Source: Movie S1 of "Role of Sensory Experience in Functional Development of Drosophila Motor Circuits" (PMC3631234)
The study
The authors block chosen sensory neurons in Drosophila embryos and larvae, measure larval crawling, and ask what sensory input does in the development and working of the motor circuits.

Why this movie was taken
It examines chordotonal organs (internal sensory organs of the body wall) in a dissected wandering third-instar larva that still makes peristaltic movements. The internal organs are removed, the ventral nerve cord and axons are kept, and a pin between brain and mouth hook holds the nerve cord in place. Genotype iav-GAL4 > UAS-GCaMP3: the calcium sensor (brighter when calcium rises) is expressed only in chordotonal organs; their axon terminals run along a longitudinal tract in the ventral nerve cord. Body-wall muscles are visible by autofluorescence. Left panel: greyscale; right panel: same view in pseudocolour (apparently blue low, red high). Anterior is left in the matching figure, probably here too. Widefield fluorescence, recorded at 30 frames/s; labelled "Quad-Speed" (apparently 4x). No clock or scale bar in the frames shown.

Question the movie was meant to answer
Does calcium in the chordotonal axon terminals change during peristalsis, and if so, where and when relative to muscle contraction?

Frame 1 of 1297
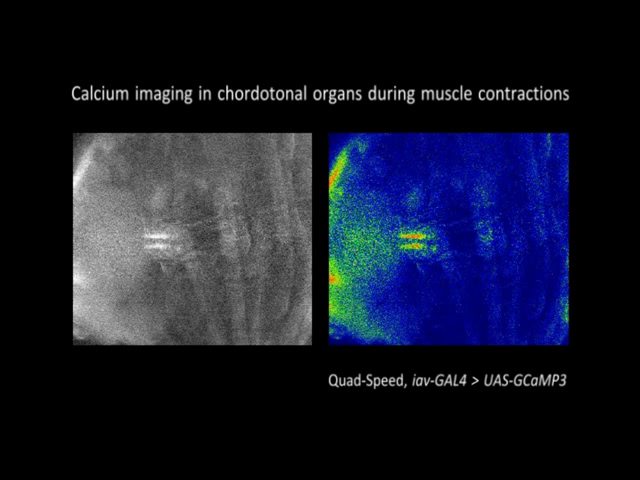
The chordotonal neurons carry information about body-wall movement into the larva's motor centre. Their cell bodies sit in each segment beneath the cuticle, and their mechanically sensitive dendrites are pulled or slackened as the wall deforms. Their axons run through the segmental nerves into the ventral nerve cord and end along a longitudinal tract on each side of the midline. In crawling larvae, motor neurons drive a wave of muscle contraction from segment to segment, so each segment's chordotonal organs should be stimulated in turn. With brain-body connections kept, this preparation asks whether the wave returns to the cord as calcium entry in the terminals, and in which segments.

The two short parallel stripes are most likely the left and right terminal tracts, where many GCaMP3-filled endings are packed together. Faint fibres trailing from the cord are probably segmental nerves, and the surrounding body-wall muscles show only weak autofluorescence. The diffuse glow around the anterior cord and the bright patches at the edge of the preparation need not report chordotonal calcium, since tissue autofluorescence and out-of-focus light add to them.

The stripes' brightness reflects sensor density as well as calcium, so one frame cannot show whether the terminals are resting or active, or whether a wave is under way. It serves as a reference for later changes.

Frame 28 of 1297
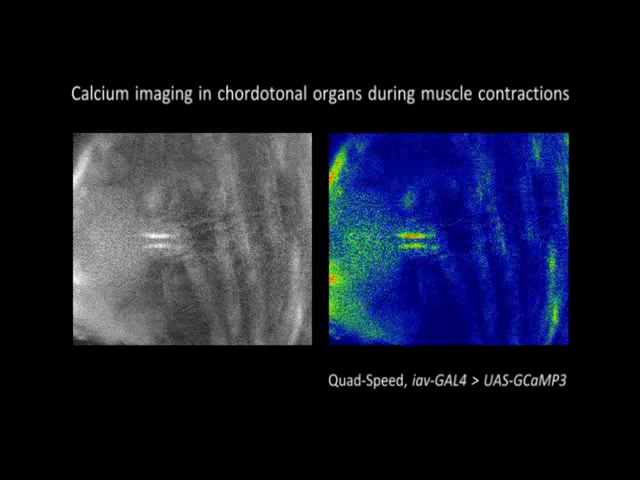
The body-wall muscles are active, but the chordotonal terminals show no matching calcium rise yet. Early in the interval the wall at the far, probably posterior, edge is pulled inward and indented, then moves back out. The muscle bands closer to the cord shift and become more distinct afterwards. This could be a contraction spreading forward from the posterior segments, though the wall may just be resettling or changing focus, and one brief episode does not establish a full peristaltic wave.

The stronger terminal tract keeps its contrast against the surrounding cord, along its anterior and middle parts, so its calcium probably holds steady. Its apparent dimming is mostly a fall in the haze around it. Only the anterior end of the weaker tract truly fades, late in the interval, perhaps because sensory input on that side is falling. No bright spot travels along the tracts. If the visible movement excites chordotonal organs, their terminals may already be near their working level, or the response may be too small to resolve here.

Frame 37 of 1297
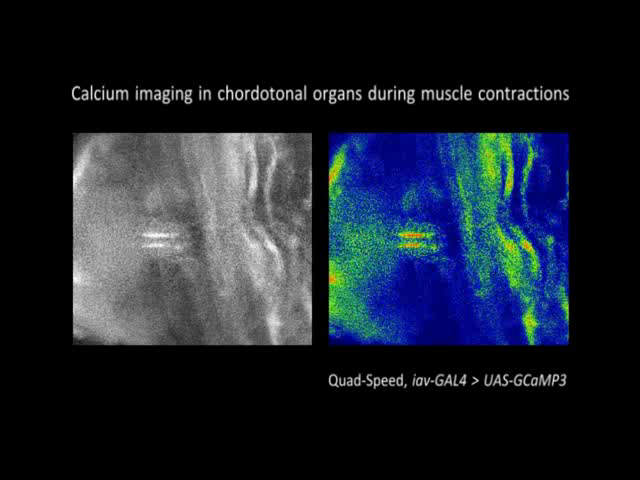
The posterior body wall is now clearly contracting, and the shortening spreads forward toward the cord. Tissue at the far edge is drawn in first, then the nearer muscle bands crowd together and buckle into sharp folds, narrowing the gap behind the terminal tracts. This supports a forward-running peristaltic wave better than the earlier, smaller indentation did, though it has not yet been followed through the anterior segments. The muscles carry no GCaMP, so their brightening probably reflects autofluorescent tissue being bunched and brought into focus.

The chordotonal terminals show no clear calcium step as the contraction advances. The weaker tract looks brighter, but most of that is light from the approaching wall, because the cord around the tracts brightens as well. Above this haze, the stronger tract even loses a little signal in its middle part while keeping its anterior end. The tracts barely move. No spot visibly travels along them, so this short interval alone cannot identify the responding segments.

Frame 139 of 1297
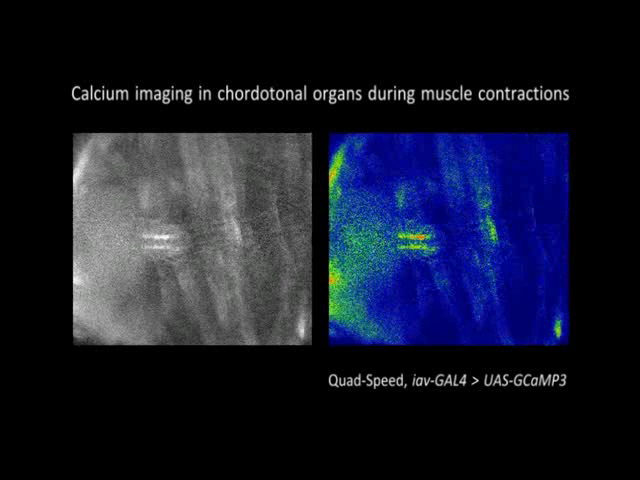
The contraction wave runs forward past the cord and releases, and calcium in the chordotonal terminals follows it and then falls. Within about two seconds of real time, if the quad-speed label holds, folded muscle reaches the rear of the cord while the folds farther back separate. The shortening then passes beside the cord about two seconds later.

The stronger tract loses signal first in its middle and posterior parts. Its anterior end stays bright until about eight seconds into the interval, well after the nearby muscle has reopened, then drops in less than two seconds. This order fits successive segments driving their own terminals, and the sharp drop suggests continued sensory input rather than slow GCaMP3 decay. Both tracts then lie low for about three seconds with the wall extended.

Late in the interval the wall slides backward until its bright folds leave view, probably pulled by contracting segments beyond the field. The stronger tract brightens again from its middle toward the posterior, while its partner responds only weakly. A new sensory wave is probably starting in hidden posterior segments.

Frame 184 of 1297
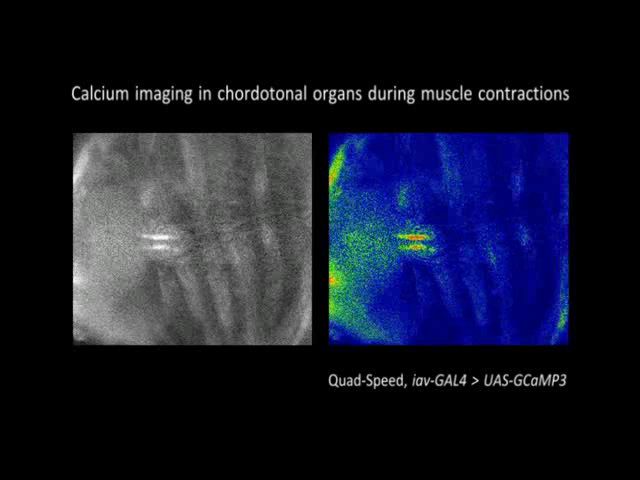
Hidden posterior segments probably hold the visible body wall pulled backward, and the chordotonal input they send is about to move forward. For roughly five seconds of real time, if the quad-speed label holds, the muscle bands behind the cord scarcely change and no far folds are seen. In the last second the nearer bands spread backward, as if stretched, and the far wall comes into view.

During the hold the stronger tract stays bright from its middle toward the posterior, while its partner remains weak. As the nearer bands are tugged backward, the partner brightens in its middle part and the stronger tract brightens at its anterior end. The posterior signal slips from its earlier peak.

The cord barely moves and the anterior glow does not rise with the tracts, so a real calcium rise on both sides is more likely than tilt. The anterior spread hints at recruitment of more anterior terminals. Stretch of the visible segments, or shortening of the hidden ones, could each excite these organs at this moment.

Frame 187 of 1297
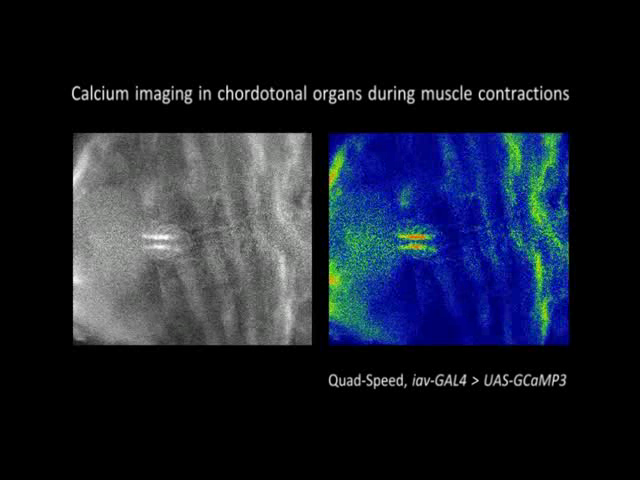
The posterior body wall abruptly shortens again, probably because its segmental muscles have started a new contraction. Within a few frames, roughly half a second or less of real time if the quad-speed label holds, tissue at the far edge is drawn toward the cord and thrown into bright folds that run across the body axis, as lengthwise shortening should produce. The muscle bands beside the cord move little, so shortening is still concentrated posteriorly. A passive snap or a change of focus could contribute, and forward spread has yet to be seen.

Both chordotonal terminal tracts stay bright, with no clear step in calcium. Their signal was already high before these folds appeared, so the visible folding cannot have caused it. Because it had risen from a low level while the wall was being pulled backward, it more likely reports segments farther back that began contracting earlier. Any response to the new folding may be hidden by GCaMP3's slow rise; a shift of the signal toward the anterior end over the next frames would reveal it.

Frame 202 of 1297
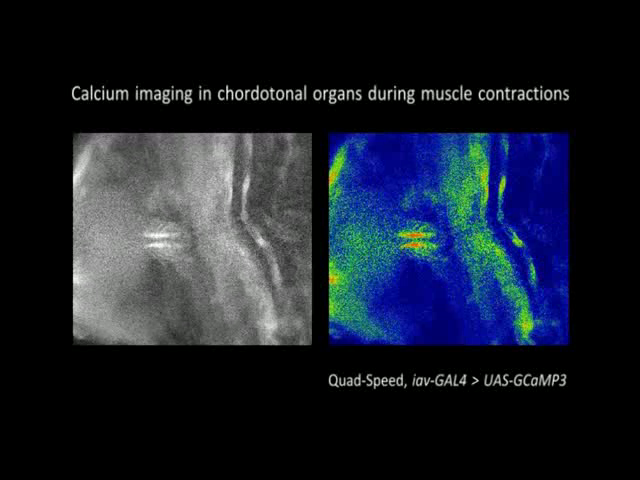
The contraction now runs forward through the segments behind the cord, and chordotonal calcium shifts forward with it, so the fold seen a moment ago was the start of a wave rather than a passive snap or focus change. The far wall is drawn in first. The separate muscle bands then pack into one dense mass that closes on the cord. The advance takes about two seconds of real time if the quad-speed label holds.

In the stronger tract the posterior part dims to its earlier low level while the anterior end brightens. In the weaker tract the anterior end also brightens, until the two look nearly matched. Within each tract the peak thus moves from the middle toward the anterior end, which suggests that more anterior segments are taking over the sensory input. The cord around the tracts brightens too, so light from the approaching muscle adds haze, but haze would not dim one end while brightening the other. The forward spread is a handover between overlapping stretches rather than a single small travelling spot, as expected if terminals from neighbouring segments overlap.

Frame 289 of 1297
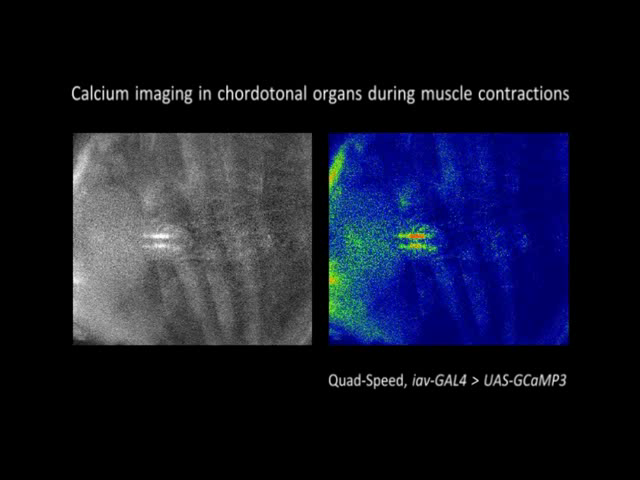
The wave passes the cord and releases, the body then bends to one side, and a new sensory wave begins. Muscle packs against the cord and reopens over about three seconds of real time, if the quad-speed label holds. The weaker tract dims as this happens, whereas the anterior end of the stronger one stays bright until the bend, so terminals of more anterior segments outlast those behind.

About five seconds into the interval the far wall is pulled in on one side much more than the other. The cord shifts slightly sideways and the anterior end of the tract on the opposite side brightens for two or three seconds. Stretch on the outside of the bend could excite those organs, though a tilt of the cord is possible.

The wall then slides backward until its folds leave view, and the stronger tract brightens from its middle toward the posterior, its partner only slightly. This signal rises afresh as the anterior signal ends, so GCaMP3 decay cannot explain it. Segments beyond the field have probably begun another contraction.

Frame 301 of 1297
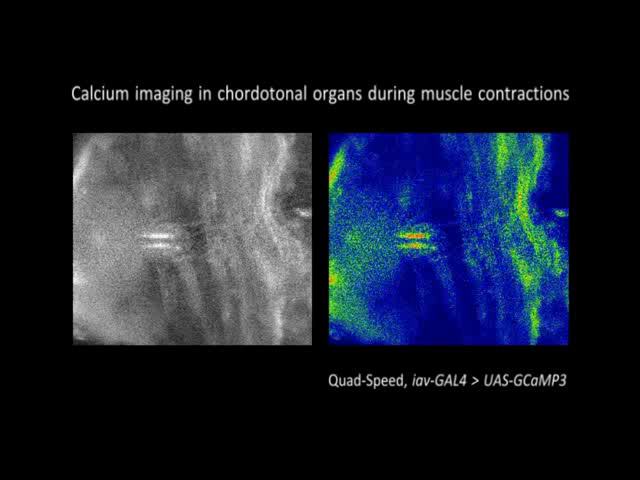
The larva starts another visible contraction from its posterior end, and the chordotonal signal begins to move forward with it. The far wall first edges into view on one side, and then both sides are pulled in quickly, most of the shortening taking under a second of real time if the quad-speed label holds. Posterior muscle bands crowd into folds across the body axis while those beside the cord remain separate. The repeated tail-first order suggests that the motor circuit is still generating forward waves, although this one has not yet reached the cord.

The stronger tract keeps its peak in the middle, but its anterior end brightens before the wall folds. The weaker tract brightens more modestly in its middle and anterior parts, close to flicker. The posterior signal stays up, so hidden segments are probably still driving their chordotonal organs while segments ahead join in. Because the anterior rise precedes visible folding, GCaMP3 lag cannot account for it. Early pull on the nearer segments, or contraction out of view, could each be responsible.

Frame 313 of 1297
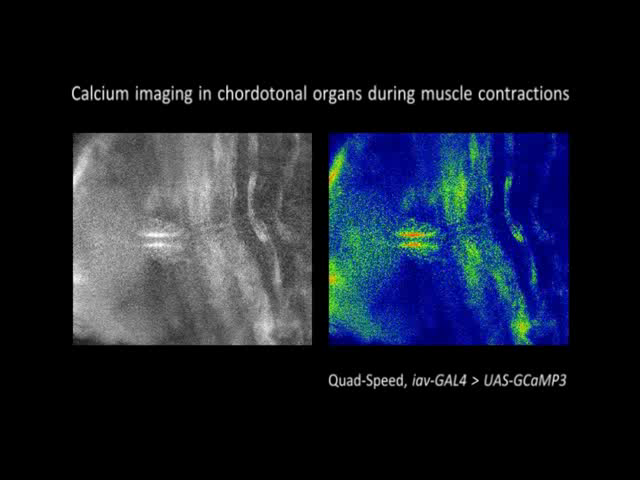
The contraction wave runs forward to the cord, and the segments behind it already begin to release. Folded muscle first packs toward the terminal tracts. By the end the shortened mass sits directly behind the cord, while thin folds farther back stand apart with open gaps between them. Contraction ahead and lengthening behind, within about 1.6 seconds of real time if the quad-speed label holds, is good evidence for forward peristalsis rather than one simultaneous squeeze.

Chordotonal calcium makes the same journey inside the cord. The posterior part of the stronger tract dims to rest and its middle part weakens, while its anterior end stays bright and becomes the peak. In the weaker tract the anterior end also brightens as the middle fades slightly. The whole cord looks brighter, probably from light scattered by the nearby muscle, but that haze cannot produce opposite changes at the two ends, and the cord moves far less along its axis than the peak does. The order of segmental input therefore matches the motor wave, posterior first and anterior later.

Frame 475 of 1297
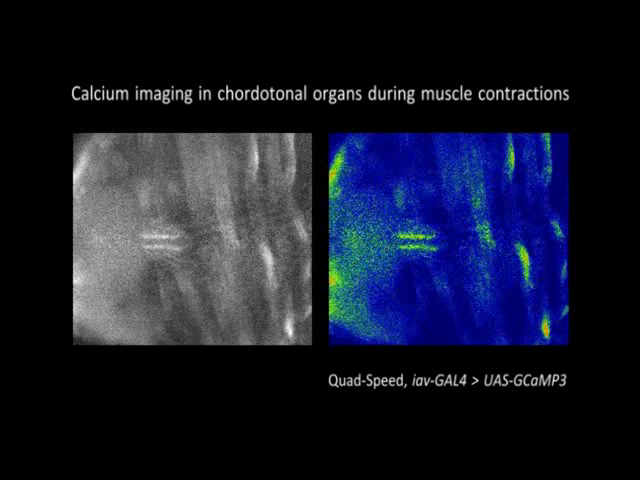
The larva completes its wave and then rests, and calcium in the chordotonal terminals settles to a low, steady level. The muscle mass behind the cord opens out within about 3.6 seconds of real time if the quad-speed label holds, and the wall then stays extended and almost still for most of the interval.

As the posterior segments release, one tract keeps a strong signal at its anterior end, while its partner is already fading. The partner is quiet after about three seconds, whereas the anterior end of the stronger tract holds for about six and then falls abruptly. Posterior terminals have gone quiet first while the wave drives segments farther forward, and the abrupt end suggests that input stops then rather than that GCaMP3 is decaying slowly. The anterior glow changes little.

The next 15 seconds or so are the clearest baseline yet. The remaining tract signal probably reflects dense sensor and resting calcium. Holding these segments extended does not raise it, which favours a response to movement or shortening, in line with isolated larval chordotonal organs, which spike transiently to stretch and to its release (PMC11418168).

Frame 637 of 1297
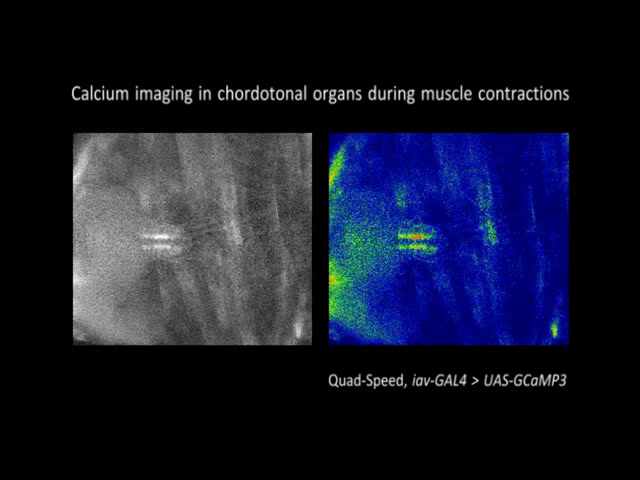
A sensory wave again travels through the cord with the motor wave, this time from a quiet baseline. Chordotonal terminals of the stronger tract brighten first in its middle and posterior part as the visible wall slides backward and its far folds leave view, probably pulled by contracting segments beyond the field. The weaker tract joins clearly only about five seconds later, if the quad-speed label holds, when the nearer bands are also drawn backward. As folded muscle packs behind the cord the peak reaches the anterior end in both tracts, and it stays there while that mass opens. Both return to baseline about 16 seconds after onset.

Because the cord moves much less along its axis than the peak does, successive segmental recruitment explains the shift better than scattered light or refocusing. Calcium that precedes visible folding probably reports an early wave in hidden posterior segments.

By the end the far folds have gone again and both tracts are bright toward the posterior, so another wave is probably starting. Whether shortening or stretch excites each organ remains open.

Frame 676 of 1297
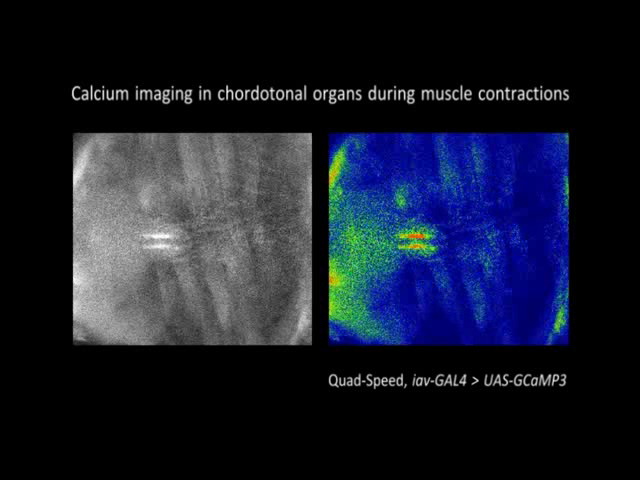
A forward wave is probably about to enter the visible segments, after being held farther back for most of this interval. For about four seconds of real time, if the quad-speed label holds, the posterior wall stays pulled backward with its far folds out of view and the bands beside the cord nearly still. Then, within roughly a second, the nearer bands spread backward and the edge of the far wall comes into view. That first backward spread looks like visible segments being stretched by contraction behind them rather than shortening themselves.

The chordotonal terminals stay active during the hold. One tract keeps its peak from its middle toward the posterior while its partner dims, so input from hidden segments probably persists, unequally on the two sides. As the bands move, the partner recovers and signal reaches farther forward in the stronger tract. That fits recruitment of more anterior terminals. The anterior glow flashes brighter at the very end, so some of the last step is not calcium, but the partner had begun to recover before the flash.

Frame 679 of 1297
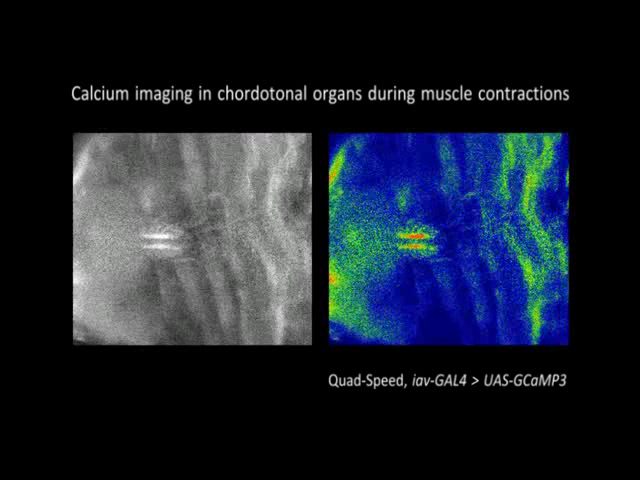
The contraction wave has now clearly reached the visible posterior segments. Within about 0.4 seconds of real time, if the quad-speed label holds, the far wall is drawn toward the cord and thrown into bright folds. The middle muscle bands shift and crowd forward, while those beside the cord barely move. This favours active shortening over a simple release of pull from hidden segments, though that release may help the wall come in so fast. The folds run across the body axis, as lengthwise shortening should produce.

Both chordotonal terminal tracts stay strongly lit, with no calcium step to match this sudden movement. Their signal was already high beforehand, so it most likely reports input from segments farther back. Any response to this shortening may still be hidden by GCaMP3's lag; a forward shift of the peak would reveal it.

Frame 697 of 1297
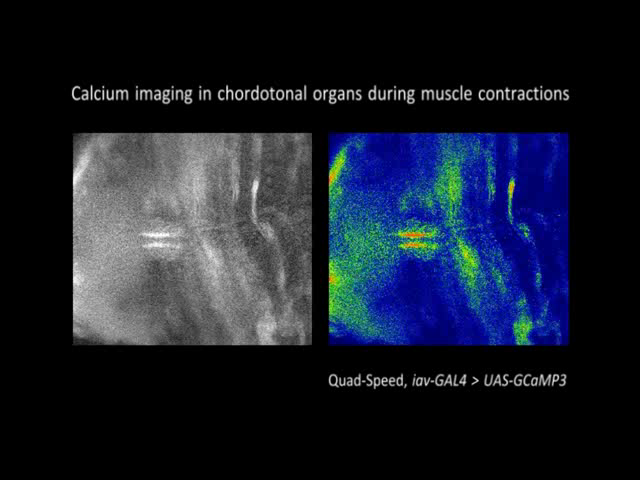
The contraction wave sweeps forward to the muscles directly behind the cord, and the segments it has passed begin to lengthen. Over about 2.4 seconds of real time, if the quad-speed label holds, the far muscle bands pack into a dense mass and the nearer bands merge into it. The rear folds then separate from this mass, opening gaps as its leading part reaches the cord. Muscles therefore shorten in front while those behind release, repeating the earlier forward wave and confirming that the fast inward pull began active peristalsis.

The chordotonal signal shifts forward during the same two seconds, meeting the test set at the start of this contraction. In both tracts the posterior part dims toward rest and the anterior end brightens, so the peak passes from the middle to the anterior end. Total signal changes little, which is why the tracts look steadily bright at first glance. A redistribution at nearly constant total is what successive segments handing over their sensory input should produce. The change is broad rather than a single spot, as expected where terminals of neighbouring segments overlap.

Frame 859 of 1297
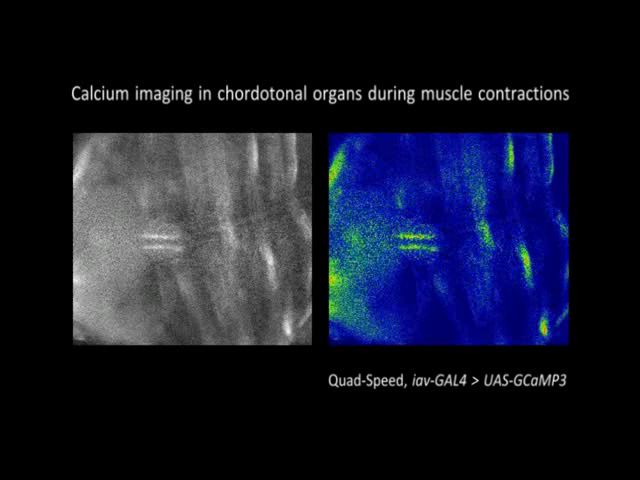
The larva sends another sensory wave through its cord, closely tied to the motor wave. The previous wave first finishes: its folded muscle opens out while the chordotonal peak sits at the anterior end, longest in the stronger tract.

Before that anterior signal settles, the next cycle probably starts in hidden posterior segments. The visible wall is pulled backward, its far folds leave view, and signal reappears toward the posterior of the stronger tract, so for a second or so two waves overlap. The wall is held back for several seconds; then the nearer bands spread backward and the weaker tract joins in, about six seconds after its partner if the quad-speed label holds. As muscle packs behind the cord the peak moves to the anterior end of both tracts and stays there while the muscle releases. Both then dim to an even baseline with the wall extended, roughly 17 seconds after the new cycle began.

This repeat, with little axial movement of the cord, makes segment-by-segment sensory recruitment the best explanation. Late signal probably comes from anterior segments still moving. Whether shortening or stretch drives each organ remains unresolved.

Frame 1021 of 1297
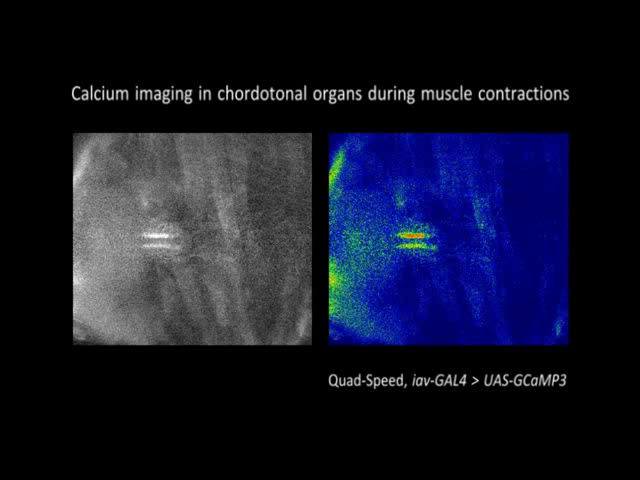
The larva rests for about nine seconds of real time, if the quad-speed label holds, then launches another forward wave with matching sensory input. During the rest the wall stays extended and both chordotonal tracts hold their low baseline, so sustained extension alone again fails to raise calcium.

The visible wall is then pulled backward until its far folds disappear, probably by hidden posterior segments contracting. The stronger tract brightens from its middle toward the posterior well before any visible folding, and its partner joins only as the wall is about to fold, some six seconds later. As muscle bunches behind the cord, with gaps opening farther back, both tracts are strongly active and the peak reaches the anterior end. The cord shifts slightly sideways at that point but hardly along its axis, and two brief dimmings of the whole field come earlier, so neither explains the forward shift.

At the end the folds vanish again within about a second. The posterior part of the stronger tract brightens afresh while its anterior end is still lit and its partner fades. The next posterior contraction has probably begun before this sensory wave is over.

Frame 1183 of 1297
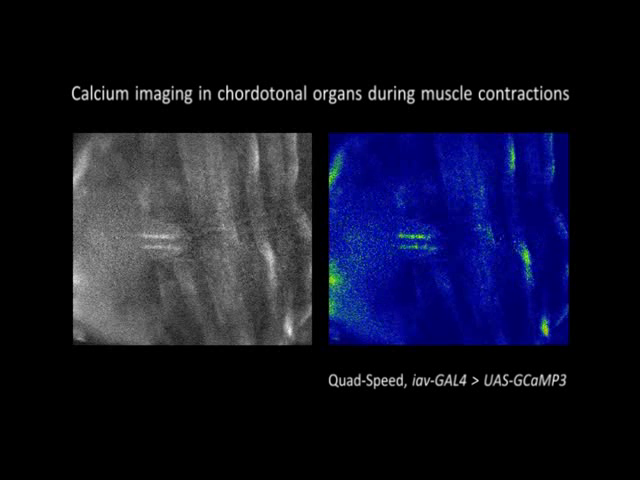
The larva completes another sensory and motor cycle, then rests. With the far folds out of view, the anterior signal of the previous wave fades and the stronger chordotonal tract is bright from its middle toward the posterior, so hidden posterior segments are contracting. The bands behind the cord are then pulled still farther backward. The anterior end of this tract brightens at once, several seconds before any visible muscle folds, while its partner barely responds. Stretch of the nearer segments could cause this, although the cord is also drawn back slightly.

When the far wall folds and muscle packs against the cord, the partner brightens too, first mid-tract and then anteriorly. As this mass releases, an anterior signal remains until it falls abruptly. Both tracts reach an even, low baseline about 18 seconds after the interval began, if the quad-speed label holds, and stay there with the wall extended.

The whole field, including the anterior glow, dims suddenly early in the cycle and stays dimmer, which is not calcium. The tracts brighten after that step, and later settle to the same contrast above the surrounding cord as in earlier pauses.

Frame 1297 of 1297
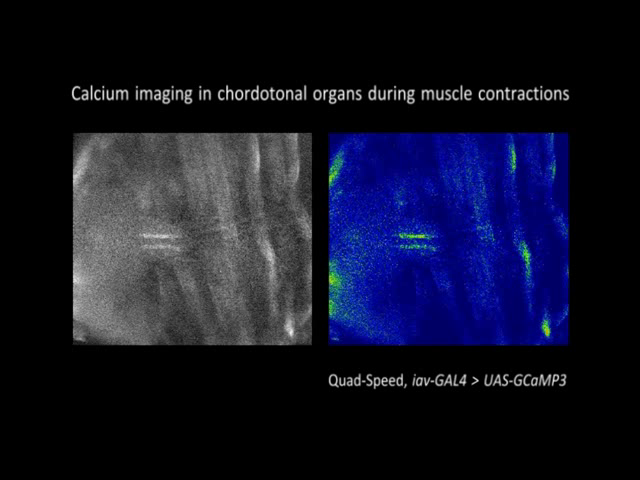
The larva stays at rest to the end of the movie, and its chordotonal terminals hold their low baseline. For about 15 seconds of real time, if the quad-speed label holds, the body wall remains extended and nearly still, and both tracts stay evenly dim with no peak at either end. One tract looks slightly brighter in the last frame, but this is within flicker, and the wall shows no backward pull to suggest a new wave.

With the quiet seconds before it, this rest lasts about as long as the longest earlier pause, so the motor circuit is pausing rather than between closely spaced waves. It also gives GCaMP3 ample time to decay, and the tracts stand out from the surrounding cord no less than in earlier pauses, so the remaining signal is most likely resting calcium and dense sensor. Together with the repeated posterior-to-anterior shifts during waves, it supports calcium rising in the terminals in step with peristalsis. Whether shortening or stretch excites each organ, and whether this feedback shapes the wave, this movie cannot decide.

